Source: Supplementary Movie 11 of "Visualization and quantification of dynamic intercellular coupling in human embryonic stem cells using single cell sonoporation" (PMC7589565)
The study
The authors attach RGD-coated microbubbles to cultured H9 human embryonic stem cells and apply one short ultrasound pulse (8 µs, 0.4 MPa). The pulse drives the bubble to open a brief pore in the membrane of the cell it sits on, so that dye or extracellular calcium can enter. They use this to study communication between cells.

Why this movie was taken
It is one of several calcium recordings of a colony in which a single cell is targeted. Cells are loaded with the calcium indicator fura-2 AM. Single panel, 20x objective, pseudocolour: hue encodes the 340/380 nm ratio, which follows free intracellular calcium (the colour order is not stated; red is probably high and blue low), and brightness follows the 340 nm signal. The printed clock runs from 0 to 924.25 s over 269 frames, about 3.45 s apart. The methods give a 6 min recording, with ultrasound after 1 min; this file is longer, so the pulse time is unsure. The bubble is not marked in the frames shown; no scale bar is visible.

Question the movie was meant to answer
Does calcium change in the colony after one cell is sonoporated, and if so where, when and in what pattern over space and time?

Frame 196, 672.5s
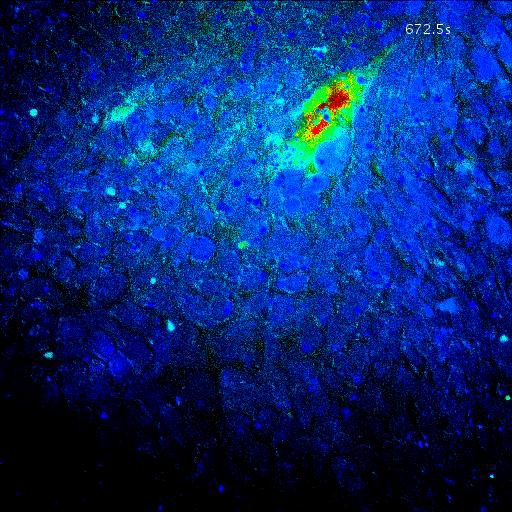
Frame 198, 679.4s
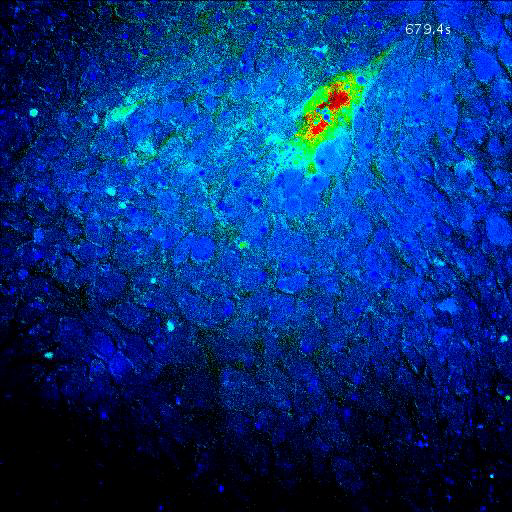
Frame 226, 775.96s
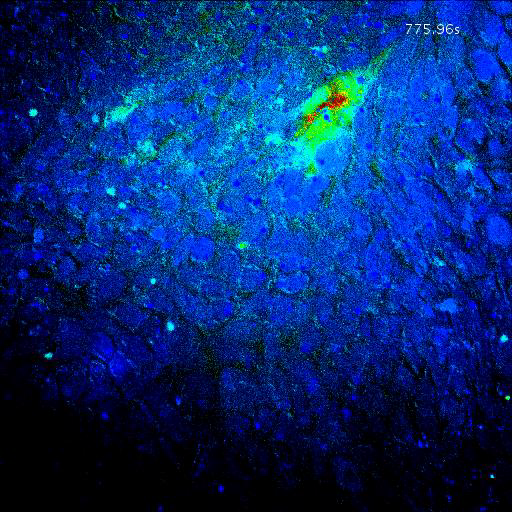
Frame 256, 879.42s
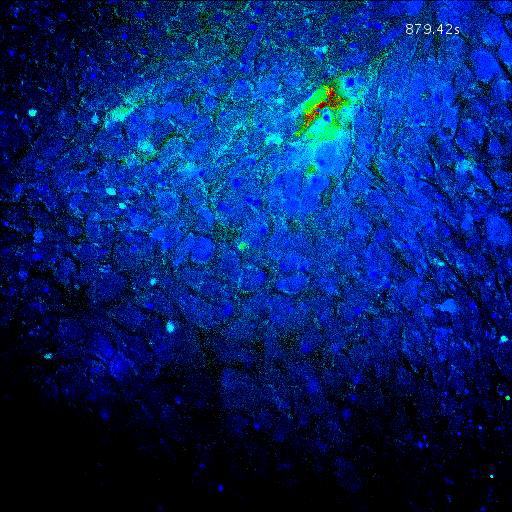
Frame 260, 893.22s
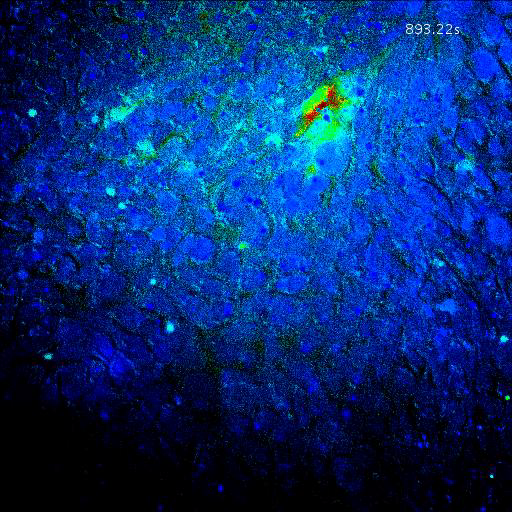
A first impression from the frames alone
One segment gives a single rebound of calcium during its recovery. Frames show this segment falling to a mid-range trough near 772 s, climbing back toward the high range by about 790 s, then dropping below the trough level by about 810 s. The margin, tail and process base do not follow. This comes about 470 to 490 s after one 8 µs pulse, with no new stimulus marked. Inference: renewed store release, a renewed pore or junction opening in the strip, or IP3-driven oscillation in an intact neighbour. The segment keeps its 340 nm brightness, which argues against renewed membrane rupture in it.

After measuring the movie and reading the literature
Calcium rebound real, but already in paper's figure
As calcium falls in the patch around one ultrasound-driven bubble, part of the patch briefly climbs again and then falls, a real event that the authors already plot and call a calcium oscillation.

One bubble pulse raises calcium in a small patch of a stem cell colony, and the patch recovers slowly. The first reader saw one segment climb again during that recovery. This is real, as a single event in a single patch. The ratio index falls from about 0.53 to 0.34 at frames 225-226, returns to 0.43 at frame 230 and reaches 0.29 by frame 238. The smoothed rise is 0.077, about five times any comparable change on the plateau. The image shifts by at most 0.1 pixel, sharpness is steady, and distant regions stay flat.

Several results go against the first reader's wording. The strip and the eastern part rise too, while the upper-right lobe keeps falling. The segment also dips and recovers around frames 153-160. Its displayed brightness falls about 4% during the rebound, opposite to what 340 nm light should do when calcium rises. The same inverse slope appears at onset and in the earlier decay, so it is not peculiar to the rebound, but brightness cannot be used to argue for or against a new rupture.

The cause is untested. Store release is a natural reading; a second leak is not excluded. The strip does not lead measurably, which neither supports nor fully excludes flow from it. Nothing here shows whether strip and segment are one cell or two.

No active block among 451 in five sister movies passes the test that picks out this event. That is weak evidence of absence, because those movies stop roughly 60-100 frames after onset and the rebound comes about 140 frames after it.

The authors already report it. Figure 9F arrows the same place and shows the same trough and sharp return; the legend and text call it an oscillation, and the supplement names it in the movie's title. My hand-read copy of that curve, detrended around the event, matches the segment at 0.88 and three uninvolved regions at 0.11-0.15. Figures 7 and 8 show no similar sharp rebound. The match works only at about 1.38 s per frame, while the printed clock runs at 3.45 s, so the rebound is either about 196 s or about 485 s after onset. That is a reporting mismatch, not biology, but it matters for anyone quoting rates.

Verdict: a real observation, already plotted and named by the authors. What remains is a map of which parts joined one event, so interest is low.

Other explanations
1. Renewed leak or reopening of the wound (~25%). For: the strip takes part, and brightness dips slightly. Against: the upper-right lobe falls meanwhile. Not excluded.
2. Junction opening from strip to segment (~10%). Against: the strip rises rather than falls; best correlation at zero lag (0.53, then 0.36 at one frame), so no lead is resolved; the strip is partly saturated.
3. Focus change or passing particle (~5%). Against: steady shift and sharpness, neighbours unchanged. A bright-field record is not available to exclude a particle fully.
4. Field-wide lamp fluctuation (<2%). Against: distant regions flat to 0.002.
The remainder is unassigned. Whether strip and segment are one cell or two is not shown.

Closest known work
PMC7589565 (opened; the source): the same event, plotted and named. Left over: which parts join in, and the time-axis mismatch.
PMC4999807 (opened in passages): human mesenchymal stem cells have spontaneous oscillations involving IP3 receptors and store-operated channels, and membrane-permeabilising electric pulses can mimic them; differs in cell and stimulus.
PMC12341962, PMC11023258 (not opened; abstracts only): oscillations in HEK293 cells; calcium waves after brief membrane disruption in corneal epithelium.

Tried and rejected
Drift, sharpness and field-wide causes. Strip leading the segment: not resolved. First block detector without noise normalisation flagged 98 of 381 blocks in S10 and was discarded; the normalised one gives 0 of 451 in S6-S10. S9 viewed: the sonoporated area is dark and retracted, so its small bump is unreliable. Whole-curve matching to Fig. 9F was too permissive and replaced by a windowed, detrended match. A first script ran out of memory. Searches found no closer sonoporation paper.

